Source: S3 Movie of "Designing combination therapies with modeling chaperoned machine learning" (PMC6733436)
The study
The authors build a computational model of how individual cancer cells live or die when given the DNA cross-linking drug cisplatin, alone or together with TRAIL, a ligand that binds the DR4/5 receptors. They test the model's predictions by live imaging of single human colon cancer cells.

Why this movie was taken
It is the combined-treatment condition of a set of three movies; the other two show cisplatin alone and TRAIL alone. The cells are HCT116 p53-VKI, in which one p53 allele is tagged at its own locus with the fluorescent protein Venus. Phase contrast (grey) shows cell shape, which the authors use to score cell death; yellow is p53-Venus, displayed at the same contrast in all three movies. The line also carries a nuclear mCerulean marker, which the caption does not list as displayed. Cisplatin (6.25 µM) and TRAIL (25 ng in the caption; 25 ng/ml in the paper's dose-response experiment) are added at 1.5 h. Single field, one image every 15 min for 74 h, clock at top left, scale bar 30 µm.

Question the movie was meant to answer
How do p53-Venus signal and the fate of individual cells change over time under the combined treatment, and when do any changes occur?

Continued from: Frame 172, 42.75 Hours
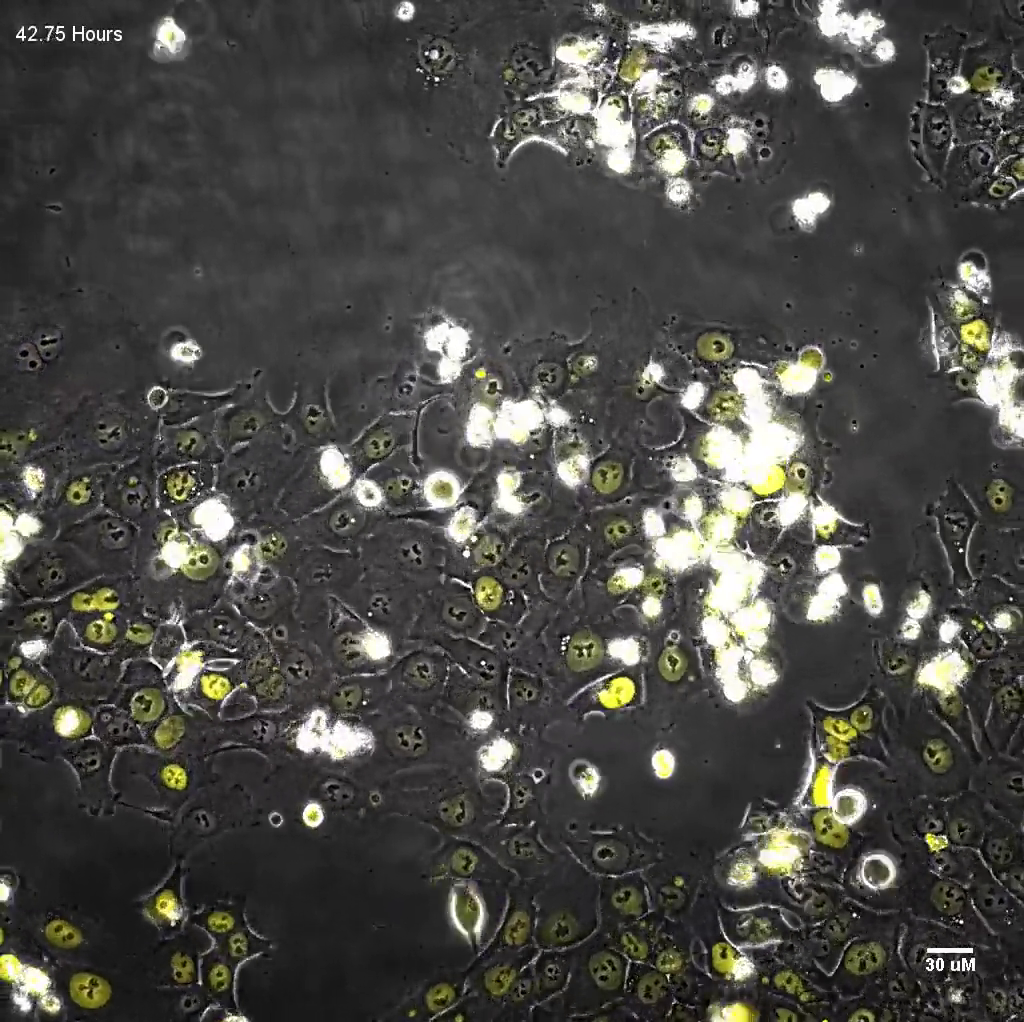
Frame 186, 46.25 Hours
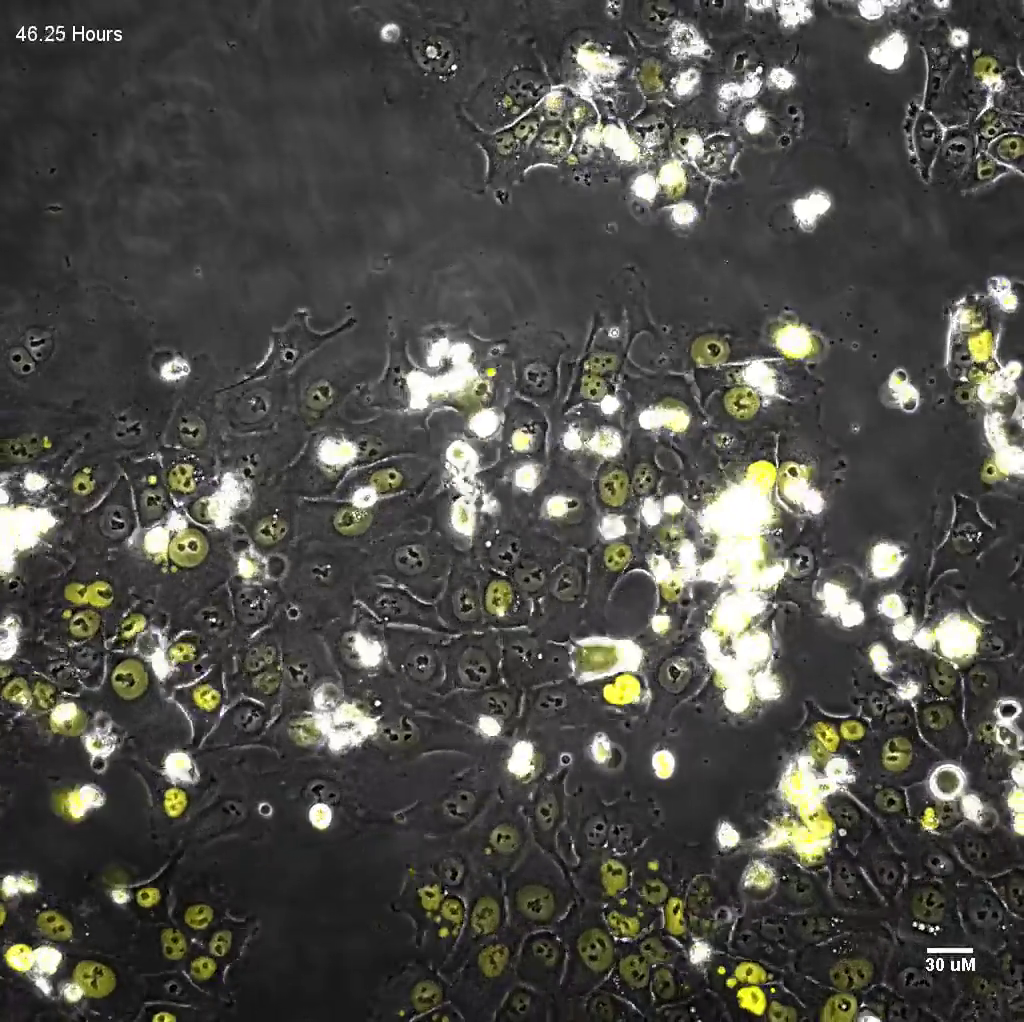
Death and mitosis are now running side by side, and one p53-positive cell shows directly how abnormal nuclei arise. In the lower-middle island, a teardrop cell that had a single, intact p53-positive nucleus at 42.5 h is a sphere by 43.0 h, lobed at 43.5 h and re-spread by 44.5 h with two main nuclei and several small p53-positive ones. Micronuclei formed in this mitosis, probably because unrepaired cross-links left chromosomes broken or missegregated. Nearby, another sphere becomes a doublet by 44.5 h and settles into a close pair of p53-dim nuclei, a cleaner division. In the large island, a cell stays spherical from at least 42.75 to 45.75 h, with a refractile body pressed against it, and has only just lost that shape at 46.25 h, suggesting mitotic delay.

The crescent-shaped p53-bright cell turns refractile by about 44.5 h and ends in a cluster of p53-positive bodies, so it was probably dying rather than just squeezed. A p53-positive cell on the large island's outer edge contracts, leaves a thin tail and detaches as a granular body between 44.5 and 45.75 h. The broad p53-positive cell in that island's lower margin contracts abruptly by 46.25 h, though death and mitotic entry still look alike there. The bright spindle-turned-polygonal cell persists with a lobed nuclear signal, so high p53 still does not fix fate.

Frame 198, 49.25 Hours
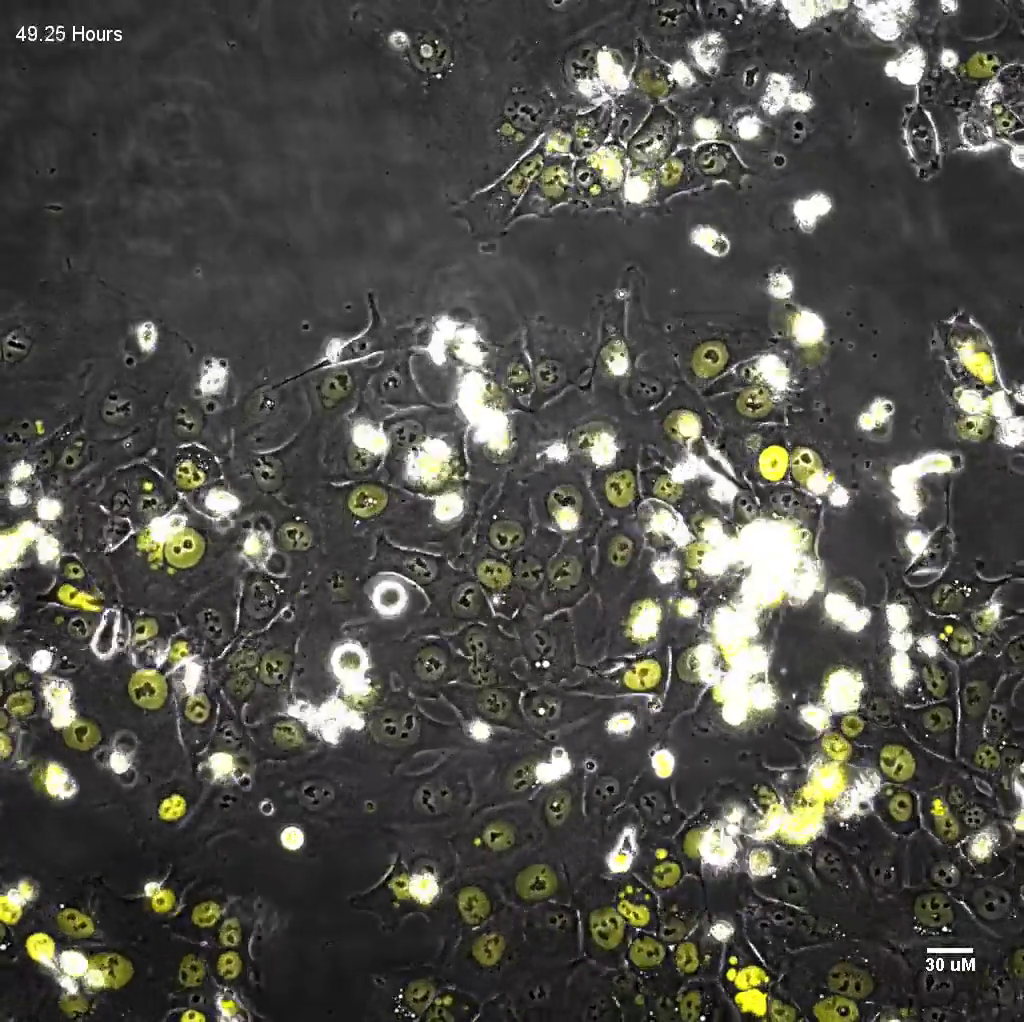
The cell that contracted abruptly at the large island's lower margin now reads as death, not mitosis: by 46.75 h it is ragged and collapsed, no daughters appear, and neighbours spread into its gap over the next hour or so. The lobed, p53-bright nucleus beside it survives, opening into a broader, dimmer oval with visible nucleoli. Part of its earlier brightness was therefore probably compaction rather than extra p53.

Faulty mitosis gives two outcomes. In the large island, the cell that had been round for over three hours re-spreads by 46.75 h and by 47.75 h is flat with a cluster of small p53-positive nuclei, as after slippage or failed segregation. In the lower-middle island, the cell that formed micronuclei at about 44 h pulls in from 47.75 h and becomes a refractile mass by 48.25 h, dying roughly four hours after its mitosis. At the left, a p53-bright paired nucleus is drawn into a narrow streak from about 48.25 h, its fate open.

Other cells still cycle. A sphere in the large island at 47.25 h has re-spread by 47.75 h, leaving two close, p53-dim nuclei, a probable division. Two new smooth spheres at 49.25 h remain unscored.

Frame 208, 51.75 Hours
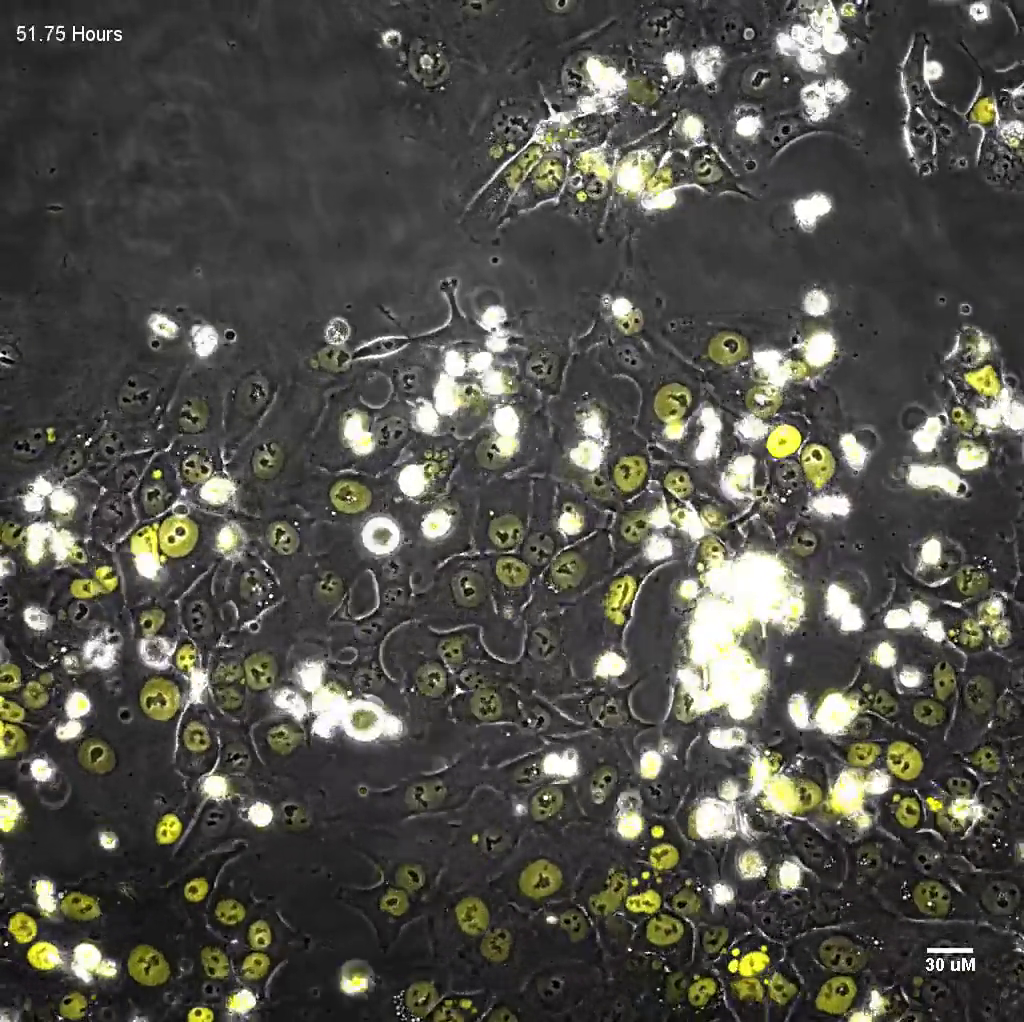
P53-positive cells are not all firmly arrested: another now enters mitosis. In the lower-middle island, p53-Venus in a flat, moderately positive cell spreads from the nucleus through the whole cell at 49.5 h, probably because the nuclear envelope has broken down. The cell is a smooth sphere at 49.75–50.0 h and re-spreads by 50.5 h, leaving several small, crowded p53-positive nuclear bodies rather than a clean pair, so segregation was probably faulty or the cell slipped out. Such escape could arise if p21 is too weak or too late to hold G2; in other work, some HCT116 clones held a prolonged G2 arrest after cisplatin while others did not (PMC3613405).

In the large island, the two spheres left open at 49.25 h both re-spread: one is lobed at 49.5 h and flattens beside refractile bodies by about 50 h, the other shrinks, becomes notched and is flat by 50.5 h. Both are probable divisions. A p53-positive cell next to that clump of refractile bodies rounds after 51.25 h, fate still open.

The left-hand paired nucleus reopens into two compact ovals, so its collapse was reversible. Smooth p53-positive nuclei also re-emerge within the lower-right refractile mass, so corpses were partly covering living cells there.

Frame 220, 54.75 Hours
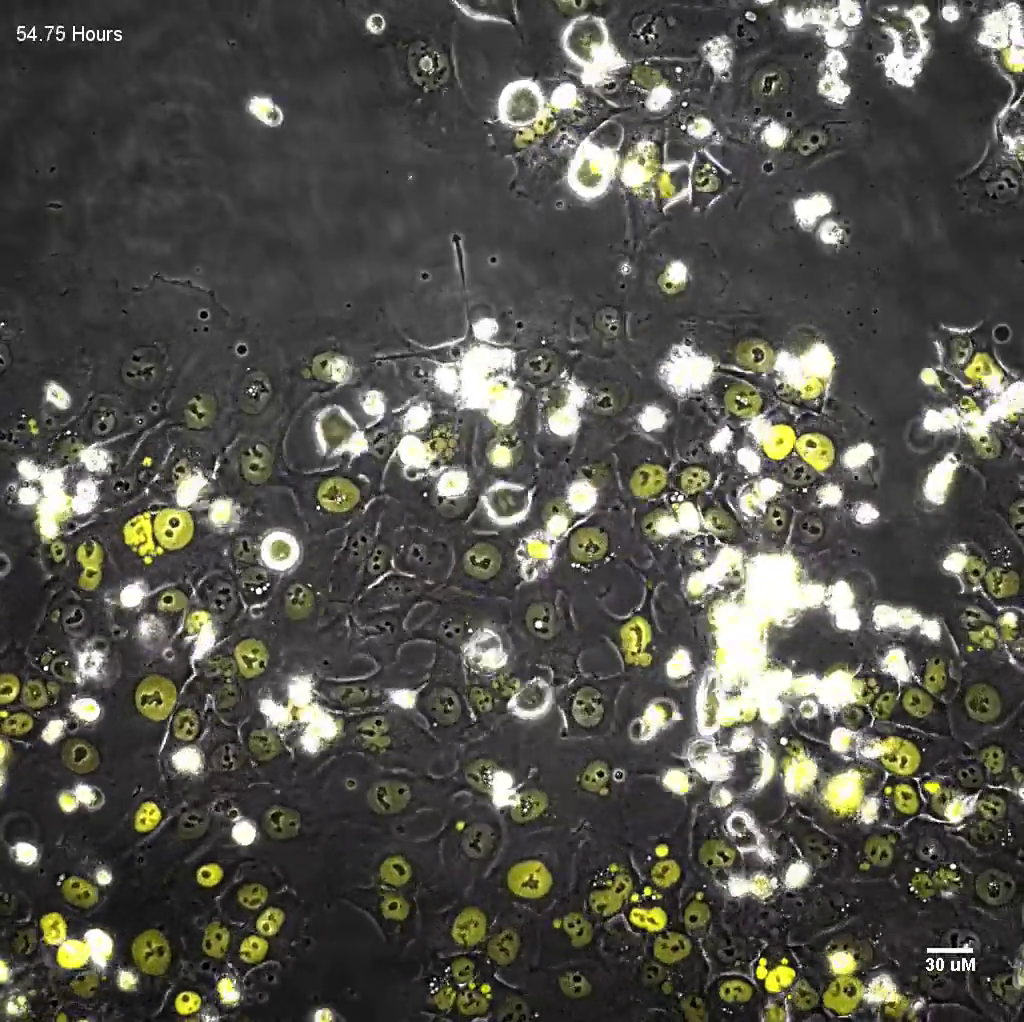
P53-positive cells are now visibly passing through faulty mitosis, as earlier micronucleated cells suggested. Toward the bottom of the large island, a flat cell with one moderately p53-positive nucleus rounds by 52.75 h, becomes a doublet at 53.25 h and re-spreads by about 53.75 h, leaving a cluster of small p53-positive nuclei. Another, at the lower right, is spherical from about 53 to 54 h, forms a doublet at 54.25 h and flattens into similar bodies. Unrepaired cross-links probably leave chromosomes broken or missegregated, so nuclear envelopes form around scattered groups; failed cytokinesis may contribute. A p53-positive cell in the lower-middle island does better: it rounds at 52.75 h and by 53.75 h has re-formed two nuclei, next to a neighbour that already carried small nuclear bodies.

Not every death follows rounding up: in the large island, a flat p53-positive cell shrinks from 53.25 h into a granular remnant around a compact, brighter nucleus, while its p53-positive neighbour survives. At the upper right, two neighbouring elongated, p53-dim cells contract together into joined spheres at 53.25 h, and at least one is blebbing by 53.5 h. One upper-island cell has stayed round for two hours, suggesting mitotic delay or impending death.

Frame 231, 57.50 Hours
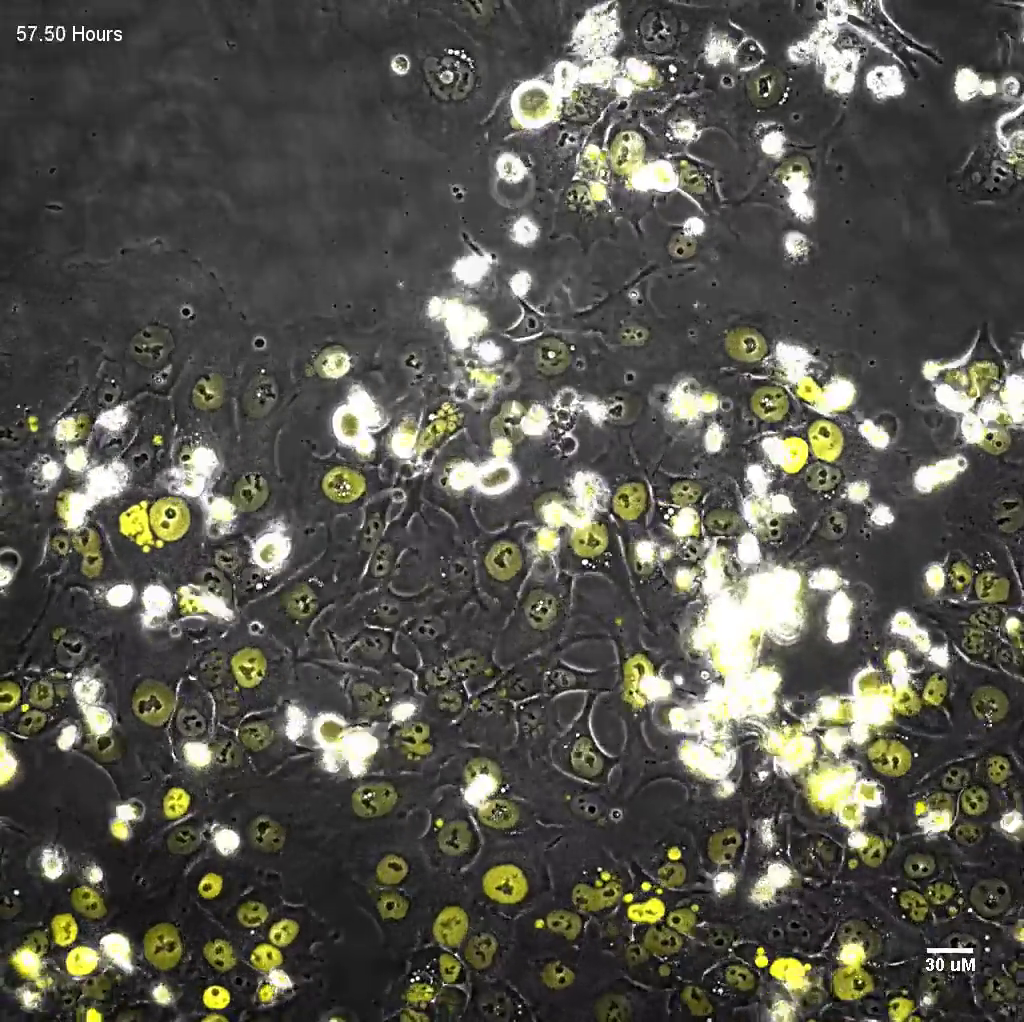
Several cells now appear held up at mitosis rather than passing through it. In the large island, two cells round into smooth spheres at about 54.75–55.25 h and stay that way for over two hours. One is only elongating at 57.5 h; the other is still round. The sphere at the upper island has persisted for nearly five hours, which favours mitotic delay over imminent death. Cross-linked, under-replicated chromosomes probably attach poorly to spindles and keep the checkpoint active, although chromosomes are not resolved here.

Delay does not fix the outcome. In the left half of the large island, a cell already round at 54.75 h turns ragged after 57 h, possibly dying. Others exit: one lower-middle cell becomes a doublet at 55.25 h and re-spreads, and a p53-positive neighbour rounds by 55.75 h and flattens by 57 h. At the right margin, another transiently round cell leaves a patch of small, dim nuclear bodies, probably micronuclei. p53-Venus stays broadly stable in the flat survivors.

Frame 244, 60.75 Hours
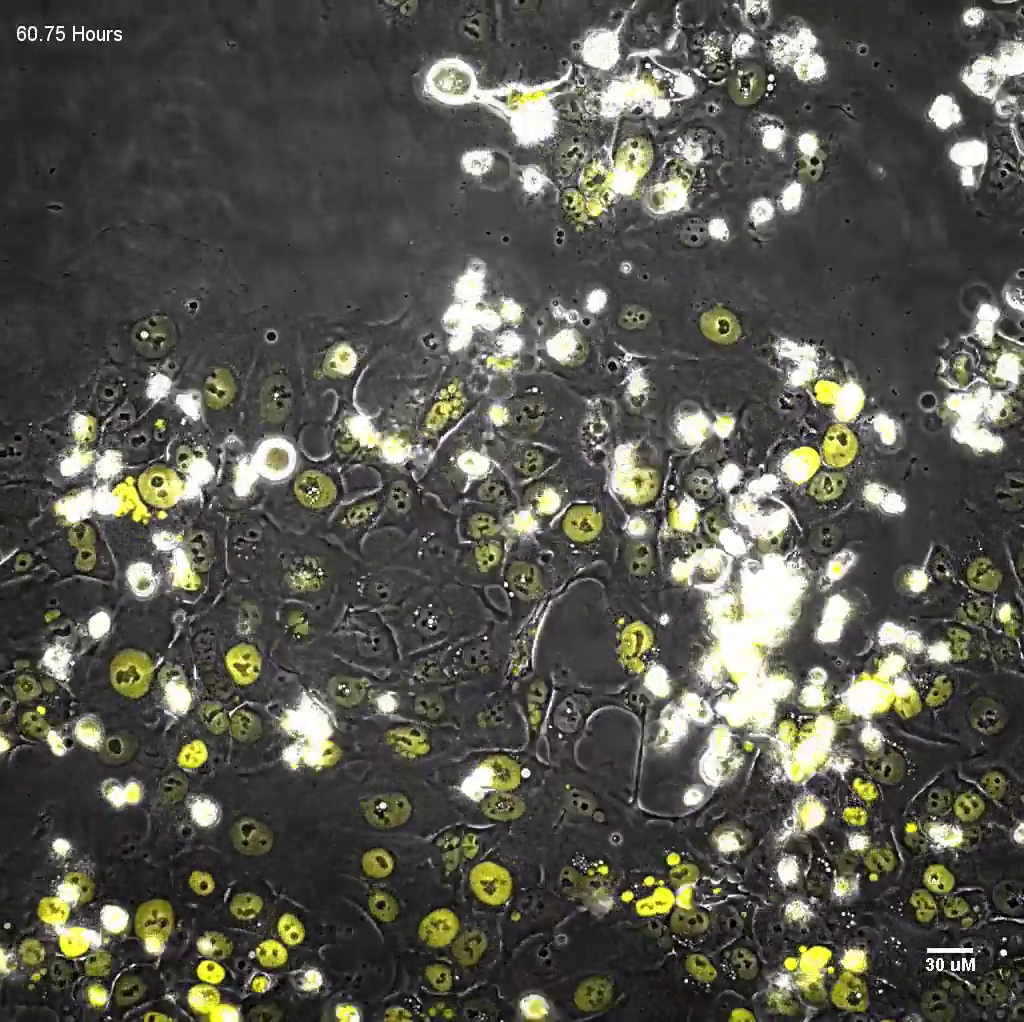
Several p53-positive cells are passing quickly through mitosis, while others stall. In the large island, a flat, clearly p53-positive cell is spherical at 59.00 h and re-spread by 59.75 h, leaving two close p53-positive nuclei, a probable division. A neighbour rounds by 58.00 h, elongates by 58.50 h and flattens by 59.00 h into small, lobed nuclear bodies; a lower-middle cell does much the same. Raised p53 therefore does not reliably block mitotic entry, and some exits again look faulty, probably through missegregation or slippage.

Other cells take longer. A flat p53-positive cell on the island's left contracts through a triangular shape, probably as adhesions release, and stays round from about 58.75 h. The upper-island sphere, held for about six and a half hours, becomes lobed at 59.25 h and flattens by 59.75 h with irregular, clustered p53-positive nuclei, so it first escaped mitosis. Within the next hour a refractile body lies over it and it is drawn into a p53-positive streak, probably dying. Beside it, a large flat p53-dim cell contracts from 59.00 h and is a sphere at 60.75 h.

The ragged cell in the island's left half also exits mitosis: a flat, fragmented p53-positive nucleus occupies its place by 58.75 h. Gaps near the corpse cluster widen as bordering cells retract.

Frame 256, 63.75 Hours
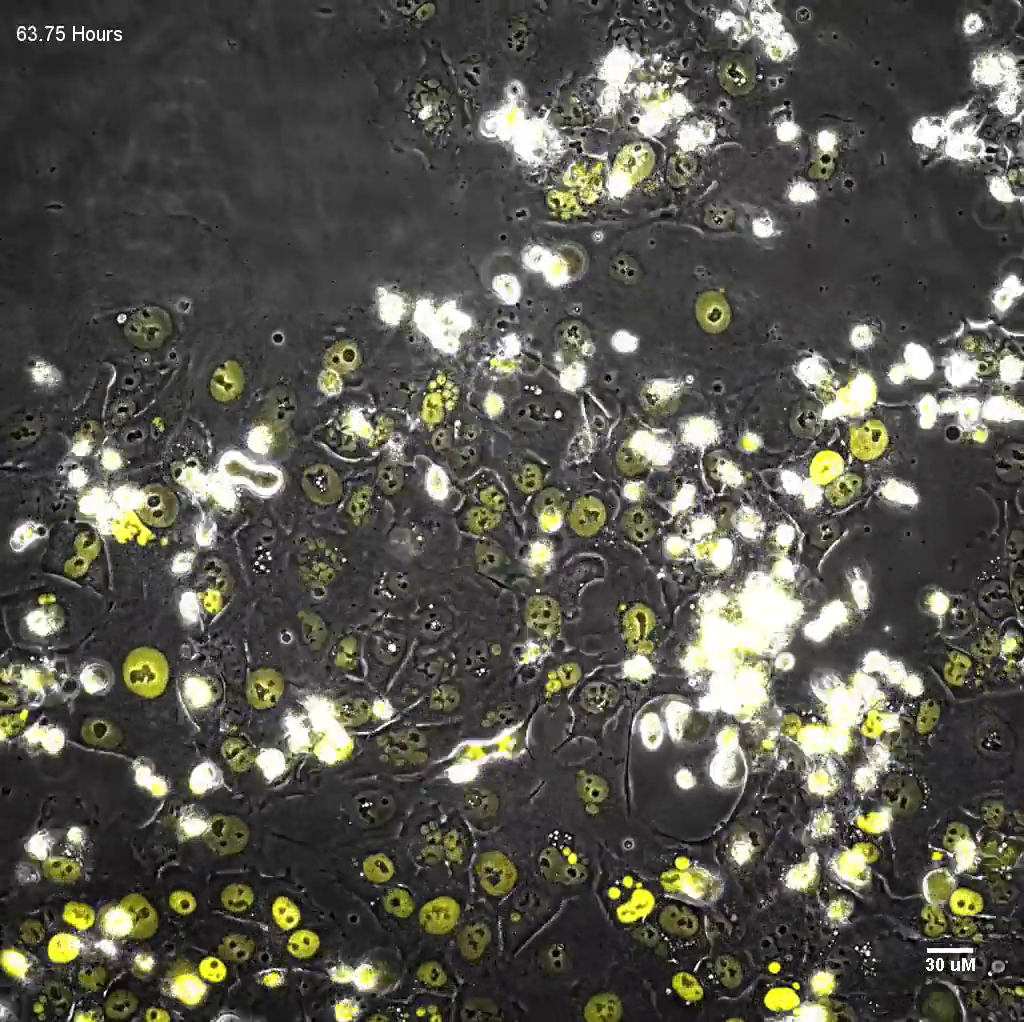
Some damaged cells now leave mitosis as multinucleated cells. At the upper island, the p53-dim cell that contracted from 59.00 h, next to the one that had been delayed for hours, is still a smooth sphere at 61.25 h, elongates by 61.75 h and is flat by about 62.5 h with many small, dim nuclear bodies. It was rounded for only about two hours, and this fits mitotic slippage, or exit with badly scattered chromosomes. The delayed neighbour, already a p53-positive streak, develops clear blisters, so it is dying soon after escaping mitosis.

The left-hand cell, round since about 58.75 h, forms a smooth dumbbell only at 63.75 h. After about five hours it is apparently trying to divide, though separation is not yet visible. By contrast, a sphere in the large island re-spreads by 62.25 h, after an hour or two.

A p53-positive lower-middle cell contracts into a refractile ball by 62.75 h, then stretches into a streak of p53-positive bodies by 63.75 h; failed mitosis and death both remain possible. Elsewhere, flat p53-positive cells, including those with clustered nuclear bodies, mostly persist, and cells spread across the central gap.

